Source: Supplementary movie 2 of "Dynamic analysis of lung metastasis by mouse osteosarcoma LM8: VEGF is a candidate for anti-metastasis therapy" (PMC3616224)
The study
The authors compare two related mouse osteosarcoma lines, the parental Dunn line and LM8, a highly metastatic line derived from it by repeated selection, at successive steps of metastasis, in mice and in culture.

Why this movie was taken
It belongs to the experiments on how tumour cells cross blood vessel walls. Mouse aortic endothelial cells (mAEC) were grown as a monolayer, and tumour cells labelled with CellTracker Red were applied on top. The co-culture was filmed on an inverted microscope from about 1 to 6 h after the tumour cells were added. This is a single greyscale panel that looks like phase contrast; no red label, clock or scale bar is visible in the frames supplied. The paper cites movies 2 and 3 together for LM8 and Dunn; by order this one is probably LM8, but the file does not say so. Frame interval and scale are not given.

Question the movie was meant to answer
How do the applied tumour cells and the endothelial cells of the monolayer behave over the hours they are together?

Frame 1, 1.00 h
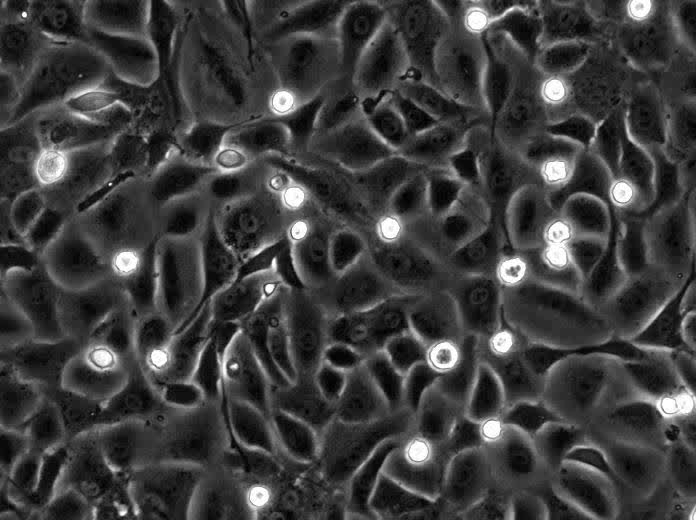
The system is a cultured stand-in for the vessel wall: a sheet of mouse aortic endothelial cells with osteosarcoma cells (probably LM8) settled on it for about an hour. Endothelial cells normally spread thin and hold one another through VE-cadherin-based junctions, whose actomyosin-backed contacts can loosen and reseal. A tumour cell leaving the blood must adhere, flatten, and work its way between or through these cells to the matrix below. The movie asks how far that goes in five hours, and whether the endothelium yields, retracts or closes over the intruder.

At this point most applied cells seem to be at the adhesion stage. Some two dozen are still compact and strongly refractile, meaning tall and barely spread, and several sit at or near endothelial borders. Singles predominate, with a few pairs. A few greyer, oval or spindle-shaped cells look flatter, and may be tumour cells already spreading or entering the sheet. Without the red label, some round cells could instead be dividing or dying endothelial cells.

The endothelium is well spread, with visible nuclei and nucleoli, but uneven: dark, angular patches between cells may be pre-existing gaps or very thin cytoplasm. A single frame cannot show whether tumour cells caused them.

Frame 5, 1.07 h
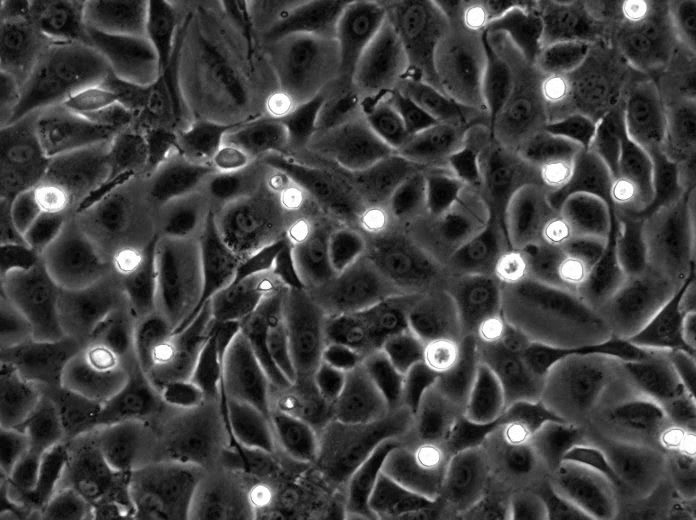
The applied cells are still mobile on top of the endothelium, so most contacts are probably early and weak, not firm anchorage. Several compact cells shift by up to one or two of their own diameters, in different directions, which argues against bulk flow or stage drift. One slides along an endothelial border near a dark patch. The larger cell near the left margin swings outward and then doubles back, and one touching pair comes apart early and stays apart. Others, including the flatter oval and spindle-shaped cells, hold their place.

The movers stay rounded and refractile, with at most slightly uneven outlines, so they have not visibly spread or entered the sheet. They may be rolling or drifting on short-lived adhesions, or probing with small blebs; phase contrast cannot separate these.

The endothelial cells barely change: their borders and the dark patches keep their shapes even as tumour cells pass, so there is no sign yet of contact-induced retraction.

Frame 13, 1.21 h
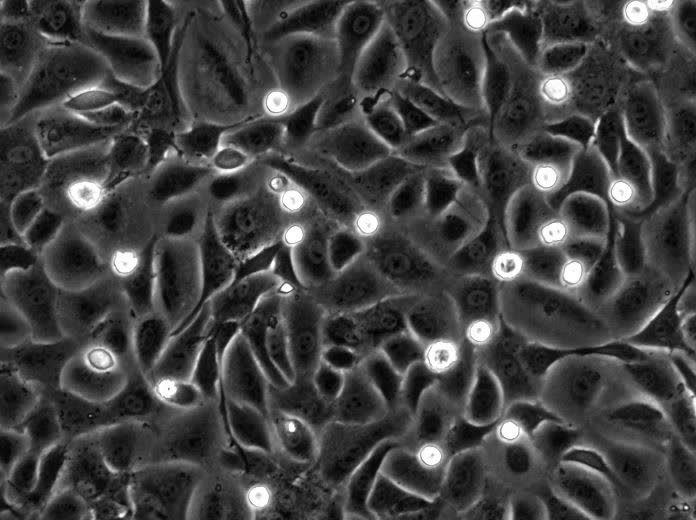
Some tumour cells are now reaching weak points in the sheet, while others are still barely anchored. The large cell near the left margin, which had doubled back, crosses about one diameter of endothelium early in the interval and settles over the dark, slit-like streak beside it. Later, a second cell with a ragged, probably blebbing outline moves quickly along a border to the rim of a dark oval patch. A small, angular bright cell or fragment also follows an endothelial edge to a corner by another dark patch.

If these patches are gaps, exposed matrix could offer integrins a firmer hold than endothelial surface, but chance encounters would look similar. Both large cells stay refractile, so arrival is not yet entry; their halos may hide part of the streak and patch, so apparent narrowing is not evidence of closure.

The touching pair near the lower right margin disappears, probably drifting away, and another cell appears at the top. Nearby endothelial borders otherwise hold their shape.

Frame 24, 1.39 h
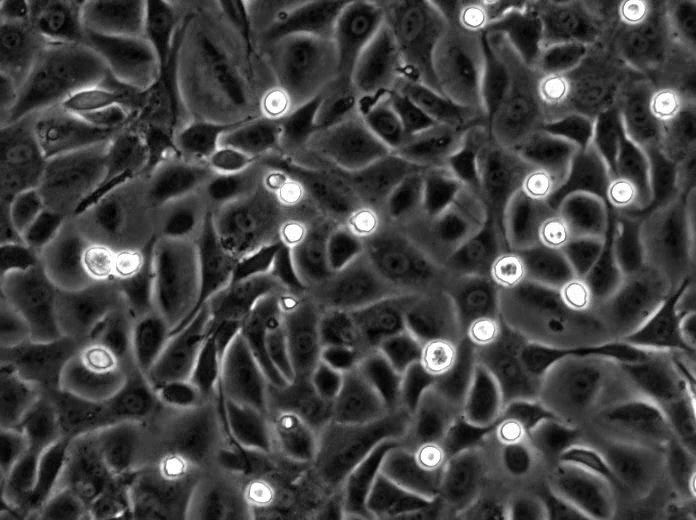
The tumour cells that had reached possible weak points do not stay there, so contact with a patch has not yet become anchorage or entry. The large cell near the left margin leaves the slit-like streak early, moves about two diameters, and ends touching a smaller tumour cell. The ragged cell also leaves its dark oval patch early, looks rounder, and stops a few diameters away over intact endothelium. The uncovered streak and patch have nearly their earlier shapes, which weakens my suggestion of a firmer hold there: the endothelium was neither visibly widened nor sealed by either visit.

At the upper right, the touching pair separates: one cell stays at the top edge while its partner travels down over the sheet along the right margin, still round and refractile, so tumour cells touching one another are no more firmly held than those touching endothelium. The oval grey cell in the upper left becomes less refractile without moving or changing outline, as a cell flattening into the sheet would. The spindle-shaped cell nearby dims slightly too, but focus could contribute.

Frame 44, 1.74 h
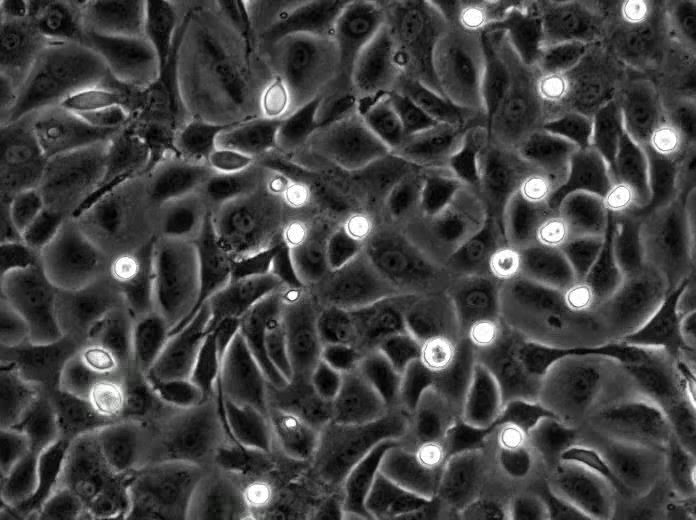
The first clear change from resting on the sheet to spreading now happens in a tumour cell at the upper left. Round and strongly refractile until about 1.5 h, it then elongates into a greyer teardrop within minutes, its long axis running along the endothelial borders it touches. Such flattening probably reflects integrin adhesion with actin-driven spreading, and may be the start of insertion at a junction. The grey oval cell at the lower left also grows lens-shaped with pointed ends while staying put. These shapes resemble the spindle cells present from the start, supporting the idea that those are tumour cells further along.

Unspread cells still roam. The large cell pivots against its smaller partner, parts from it by 1.57 h, then briefly touches the anchored oval cell and moves past, so contact between tumour cells does not hold it. Another, at the lower left, passes a neighbour and nearly leaves the field.

The surrounding endothelium shows no clear retraction, and passage through it is not demonstrated.

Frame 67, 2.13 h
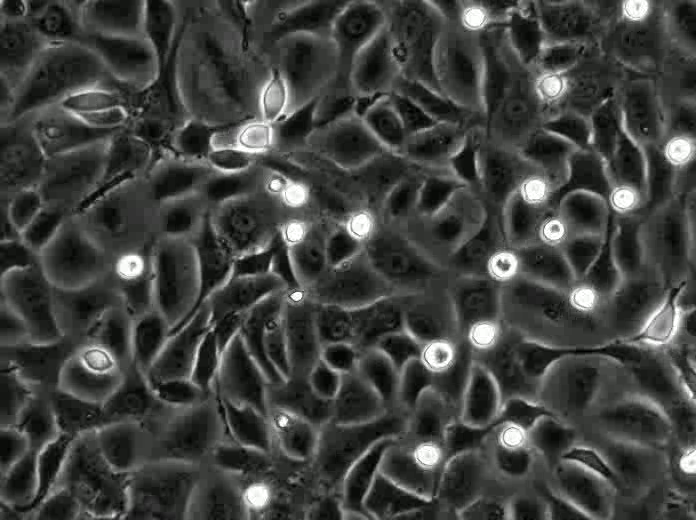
Adhesion is giving way to spreading in more tumour cells, while cells of the sheet begin to contract. The upper-left teardrop cell stays put and narrows, keeping a pointed tip along an endothelial border, as expected of polarised, actin-driven spreading or probing at a junction. At the upper right, a compact cell loses some refractility from about 1.9 h and becomes slightly angular, but it keeps a rounded outline, so flattening is only a possibility.

Just below the teardrop, a flat, dark cell of the monolayer gains bright edges from about 2.0 h and thickens into a tall, angular body with a greyer extension. Near the right margin, a flat triangular cell that had looked like a dark angular patch does the same: its edges brighten at about 2.05 h and by 2.13 h it is a refractile body still tethered by processes. Both were flat cells lying in the sheet beforehand, so neither is a newcomer inserting from above; they may be rounding for division or contracting. The triangular cell also shows that at least one dark patch is thin cytoplasm, not a gap.

The large roaming cell leaves the anchored oval cell and exits the field by about 2.0 h. Most other applied cells remain round, and crossing is still unproven.

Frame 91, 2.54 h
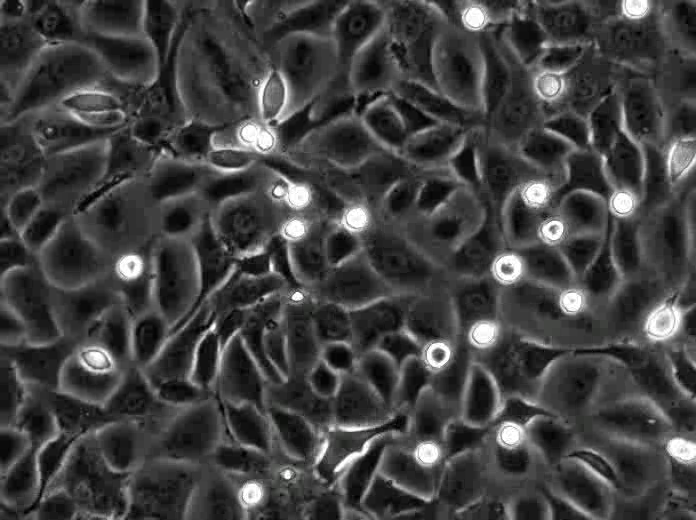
Division now explains one ambiguous shape change: the angular cell below the upper-left teardrop rounds by about 2.3 h, pinches from about 2.4 h and ends as two touching round daughters. Its origin as a flat cell suggests endothelial mitosis, though an already spread tumour cell remains possible; contraction provoked by the intruder is now unlikely. The triangular cell near the right margin draws in its processes and rounds in place, perhaps also entering mitosis, or contracting.

The tumour cell that had wandered down from the top edge now settles at the right margin and spreads. Round and refractile at 2.1 h, it grows a point from about 2.2 h, greys from about 2.35 h and is a grey wedge fitted between endothelial cells by 2.54 h, repeating the teardrop cell's switch over about 20 minutes. Because it was seen roaming on top of the sheet, it is a more secure case of an applied cell spreading than cells already flat at the start.

In the lower centre, a dark flat cell gains concave, bright edges after 2.4 h and turns greyer as it draws inward, keeping one long arm. This is contraction of a single cell rather than junctions parting. The nearest large round cell stays a short distance away, so tumour contact did not trigger it. Crossing is not seen.

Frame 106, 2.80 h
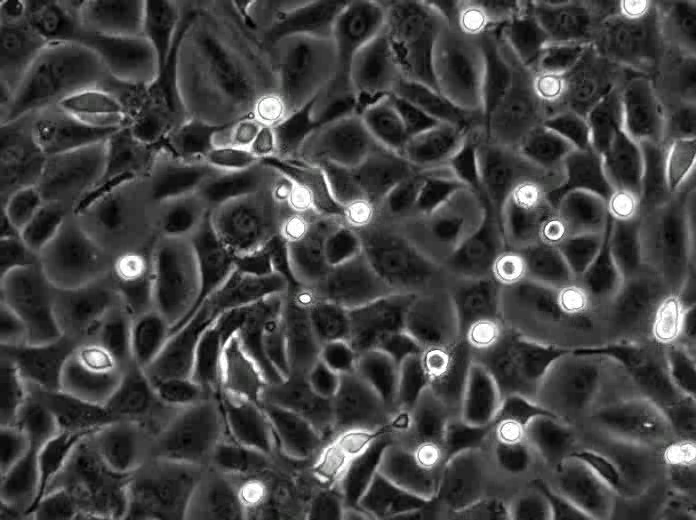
The sheet's own cells are now contracting one after another, and two of them begin to divide. In the lower centre, the contracting flat cell thickens into a refractile, curved body, narrows at its middle by about 2.73 h and is two lobes by 2.80 h, trailing a thin, knob-ended strand, probably a retraction fibre. It pinches without ever becoming round, so this is mitosis with incomplete rounding. The rounded cell near the right margin elongates and shows a waist by 2.80 h, consistent with the start of cleavage.

From about 2.75 h an elongated neighbour of the lower-centre cell begins the same edge brightening, as does a slender cell among the central tumour cells. Only the slender cell clearly lies against tumour cells, so entry into mitosis is as plausible as a response to the intruders.

The two daughters at the upper left start to grey at about 2.68 h and flatten, re-adhering after division. Above them, the spread teardrop cell rounds abruptly after 2.75 h, so its spreading was not stable anchorage; it has lost adhesion or is entering mitosis. Most tumour cells remain round, and none visibly crosses.

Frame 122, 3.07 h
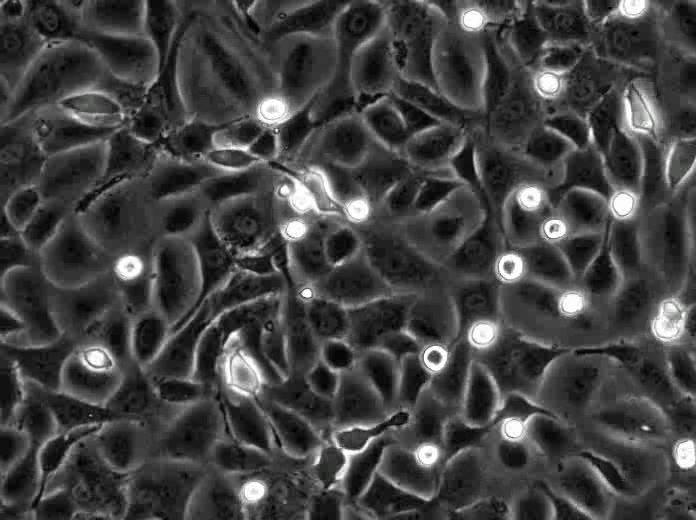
Division, more than retreat from the tumour cells, now best explains the serial contractions in this sheet. The two lower-centre daughters lose refractility from about 2.9 h and lie flat and dark by 3.07 h, still close together: they re-adhere within about a quarter of an hour of cleavage, and the knob-ended strand persists on one of them. The right-margin cell cleaves into two touching lobes by 2.87 h, confirming the division suspected earlier, but its daughters stay refractile.

The elongated neighbour in the lower centre draws in to a thick, angular body, leaving thin strands, probably retraction fibres that keep it anchored. The slender cell between the central tumour cells thickens too, and a flat cell at the upper right starts after about 2.9 h. These may be entering mitosis, though none has divided yet.

The former teardrop cell stays round, widening slightly at the end. The tumour cell at the right margin keeps its grey wedge shape among the endothelial cells. Most other tumour cells stay round and nearly in place, with no visible crossing.

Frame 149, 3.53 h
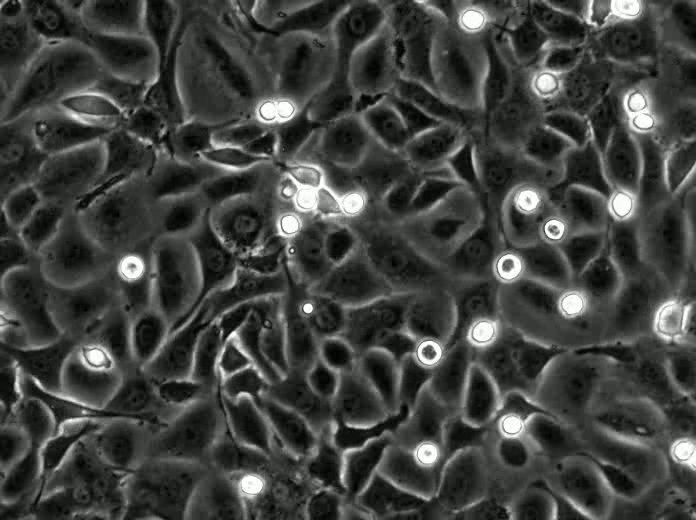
Most of the cells suspected of entering mitosis now divide, so the wave of contractions largely reflects proliferation rather than endothelium retreating from tumour cells. The angular lower-centre cell pinches by 3.23 h, and its daughters are flat, dark and back in the sheet by 3.47 h. It never fully rounds, and such fast respreading probably relies on retained adhesions and retraction fibres. The flat upper-right cell rounds more completely, cleaves from about 3.3 h and ends as two refractile daughters.

The former teardrop cell also divides by 3.23 h; its pair then swings around while staying round. Its loss of spreading was therefore mitotic rounding, not failed anchorage as I had offered. If it is a tumour cell, spreading did not prevent cycling.

Among the central tumour cells, the slender cell resolves into two grey bodies by 3.53 h, probably daughters, which removes the best candidate for a contact response. Most round tumour cells stay in place, with no visible crossing.

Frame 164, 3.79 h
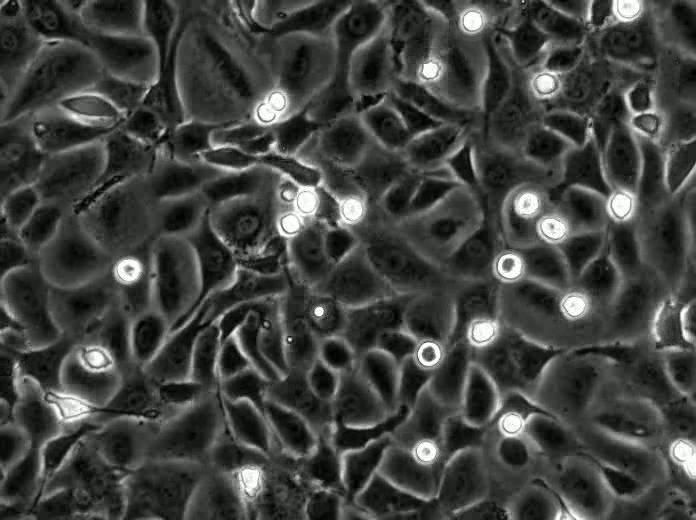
Daughter cells are now rebuilding the sheet, refilling the space their mitoses had opened. The upper-right pair greys from about 3.62 h and lies dark and angular by 3.79 h. The pair at the right margin, which cleaved at about 2.87 h, is slower: it greys through this interval and lies dark between endothelial cells by about 3.75 h. Among the central tumour cells, both grey bodies flatten, one elongating along a border, which supports division of the slender cell. Its tumour neighbours stay round beside it, neither blocking its respreading nor visibly entering as it rounded.

The former teardrop cell's daughters remain round more than half an hour after cleavage. Weak adhesion of tumour cells to endothelium could explain that, but the slow right-margin pair shows that a sheet cell's daughters can be late too.

Two more flat cells contract. At the lower left, one draws in from about 3.6 h to a refractile body with a long process; at the bottom edge, another does so from about 3.67 h, leaving a thin tether. Both may be entering mitosis. The round cell at the bottom becomes tapered and ragged after 3.7 h, perhaps spreading or blebbing. A ragged cell enters from the top and slows over intact endothelium. No crossing is visible.

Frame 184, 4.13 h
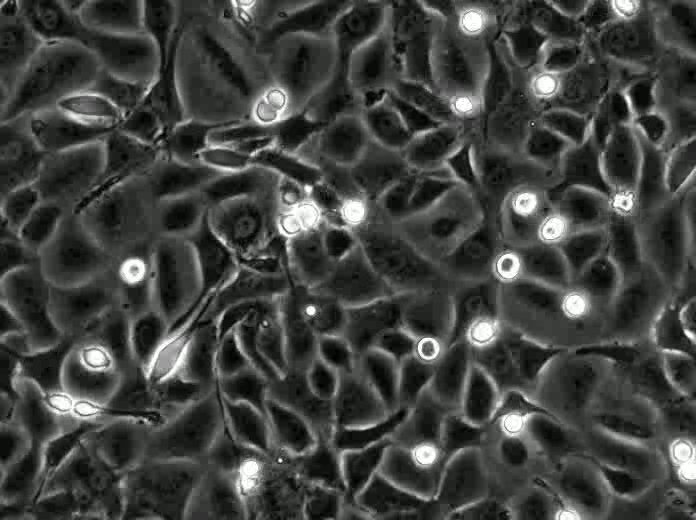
The endothelial sheet keeps cycling while the tumour cells on it stay largely round and restless. The contracted cell at the lower left pinches in two from about 3.96 h, and by 4.13 h its daughters lie end to end, one keeping the long process. This confirms mitosis in a cell that never fully rounded. A flat neighbour to its upper right contracts abruptly between 4.01 and 4.08 h into a spindle with a long tail, and may follow. At the top edge, another elongated cell pulls back its curved arm between about 3.9 and 4.1 h, leaving a bright body at the edge. The right-margin daughters flatten further, resealing that part of the sheet.

The former teardrop's daughters finally lose some refractility but stay in place, probably beginning to flatten.

Two central tumour cells come into contact as the upper one moves toward the lower. A small bright knob, clear from about 3.88 h, stays behind at the endothelial border that cell had touched, so a remaining attachment or the border itself is likelier than a bleb. A right-hand tumour cell turns ragged by 4.13 h, from actomyosin-driven blebbing or early death. The ragged bottom cell becomes compact and lobed, favouring blebbing over spreading. Another tumour cell drifts back and forth near the top. No crossing is visible.

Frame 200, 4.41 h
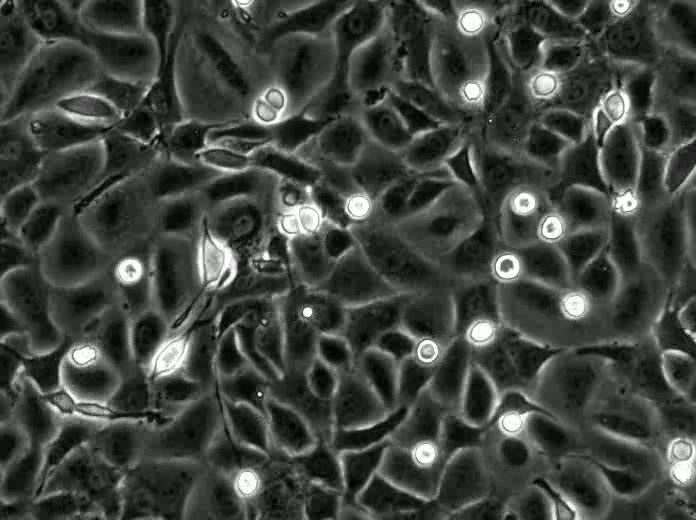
Mitotic contraction continues through the endothelial sheet, now in adjacent cells. The lower-left spindle shortens and thickens but has not cleaved. The flat cell at the end of its tail shows brightening borders from about 4.22 h, then thickens abruptly between 4.32 and 4.36 h, still tethered by thin processes. Another flat cell at the upper right draws in from about 4.22 h to a refractile oval. Neither new contractor has a tumour cell against it, so pre-mitotic contraction remains likelier than a response to intruders. The lower-left daughters meanwhile flatten. At the bottom edge, the sheet cell that had contracted and stayed round spreads again from about 4.29 h along the tether it kept, as a cell finishing mitosis would, though its cleavage lies out of view.

The lens-shaped tumour cell above those daughters loses its pointed ends and becomes lobed from 4.22 h, so spreading held since about 1.7 h is now being reversed, with blebbing. The bottom cell, conversely, rounds up smoothly by about 4.29 h, so its lobes were reversible, which argues against death there; the right-hand ragged cell stays lobed and looks smaller.

Two touching central tumour cells turn greyer but keep their rounded outlines, perhaps starting to flatten. Crossing remains unproven.

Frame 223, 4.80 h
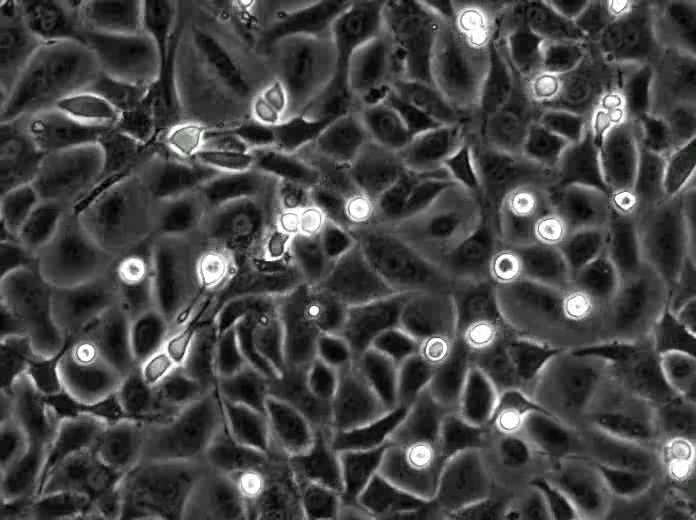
Both cells suspected of entering mitosis at the last note behave as expected, so proliferation still drives most shape change in the sheet. The lower-left spindle cleaves between 4.54 and 4.60 h, and its daughters grey while staying end to end. The cell at the end of its tail rounds over the same period, keeping thin tethers, but has not divided. The upper-right oval pinches in two by 4.73 h, while a grey cell pressed against its side also thickens. Near the upper-left lens-shaped cells, another flat cell contracts abruptly after 4.66 h.

Beside the central tumour pair, a small flat, dark cell or cell fragment contracts after about 4.65 h into a halo-edged oval. It already lay there, so a tumour cell newly inserting is unlikely; contraction at the contact, entry into mitosis or death remain open. The pair itself stays round, which weakens my suggestion that it was flattening.

The former teardrop's daughters become grey and one becomes pointed, supporting slow flattening. The lobed left-hand tumour cell is smooth again by 4.6 h, but round and smaller, not lens-shaped: its blebs were reversible and its spreading was lost. The right-hand lobed cell keeps contracting. Near the top, a round tumour cell travels up to touch another by 4.60 h and stays. No crossing is visible.

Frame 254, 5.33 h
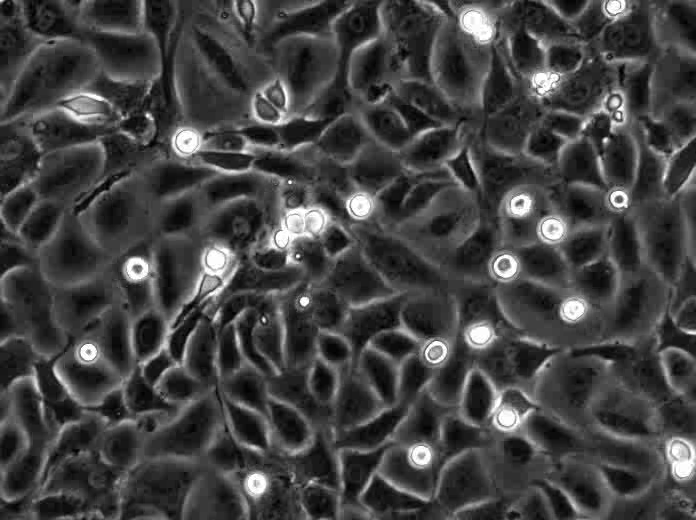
Division and re-adhesion continue in the sheet, but some cells may now be dying. The cell at the end of the former tail pinches in two between 4.97 and 5.08 h. By 5.33 h one daughter is still round, while the other greys and tapers along the retained tethers; in other cultured cells such fibres do guide daughters back into the mother's footprint (PMC7614879). The spindle's daughters lie dark and flat by about 5.08 h. The contracted upper-left cell rounds fully by 5.08 h, as expected in mitosis, but has not cleaved. The upper-right division goes differently: its two products are unequal and shrink to small refractile balls instead of flattening, suggesting an abortive division or death, while the grey cell beside them spreads flat.

Beside the central tumour pair, the dark body shrinks into a small refractile ball, with granules nearby and no cleavage, which favours death over mitosis. The right-hand tumour cell that had blebbed is smooth by 5.1 h but has lost more than half its projected area, so its blebbing ended in shrinkage. A smooth round cell at the upper right breaks into clustered blebs after 5.16 h, from early apoptosis or reversible blebbing.

The former teardrop's daughters darken further. The contracted cell at the top edge greys to a lens with a dark tip, probably re-adhering. Most tumour cells stay round; none visibly crosses.

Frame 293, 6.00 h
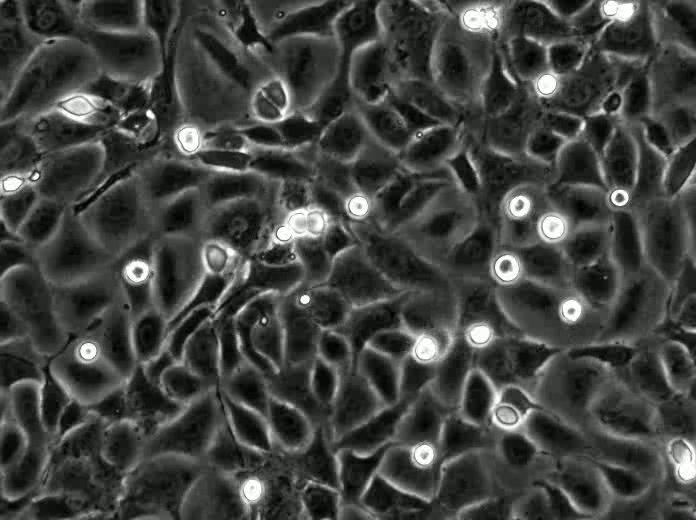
By six hours a minority of the applied cells are flattened or flattening, while most remain round on top. The former teardrop's daughters press together under one rounded, bright outline without extending further. A round cell at the lower right greys to an oval after 5.66 h, and one of a touching pair at the lower right margin elongates and greys, both probably starting to spread. The lens at the top edge becomes a dark, angular body with processes by about 5.6 h; because a cell of the sheet drew back its arm there earlier, this is more likely re-adhesion after division than a tumour cell entering.

The blebbed upper-right cell is smooth by 5.66 h and full-sized, so its cortex recovered and early apoptosis is unlikely. A round cell farther down, to the right of centre, then blebs from 5.45 h, carries a pale bleb from about 5.7 h and is compact by 6.00 h. A small tumour cell at the top also blebs repeatedly.

At the lower left, the second daughter greys but is still compact at 6.00 h, nearly an hour after cleavage, beside its flat sister. The contracted upper-left cell stays round and only loses its circular outline near the end, without cleaving, while the nearby spindle cell and a flat cell at the left margin thicken, perhaps entering mitosis. The sheet shows no general retreat, and phase contrast cannot show whether any tumour cell got beneath it.

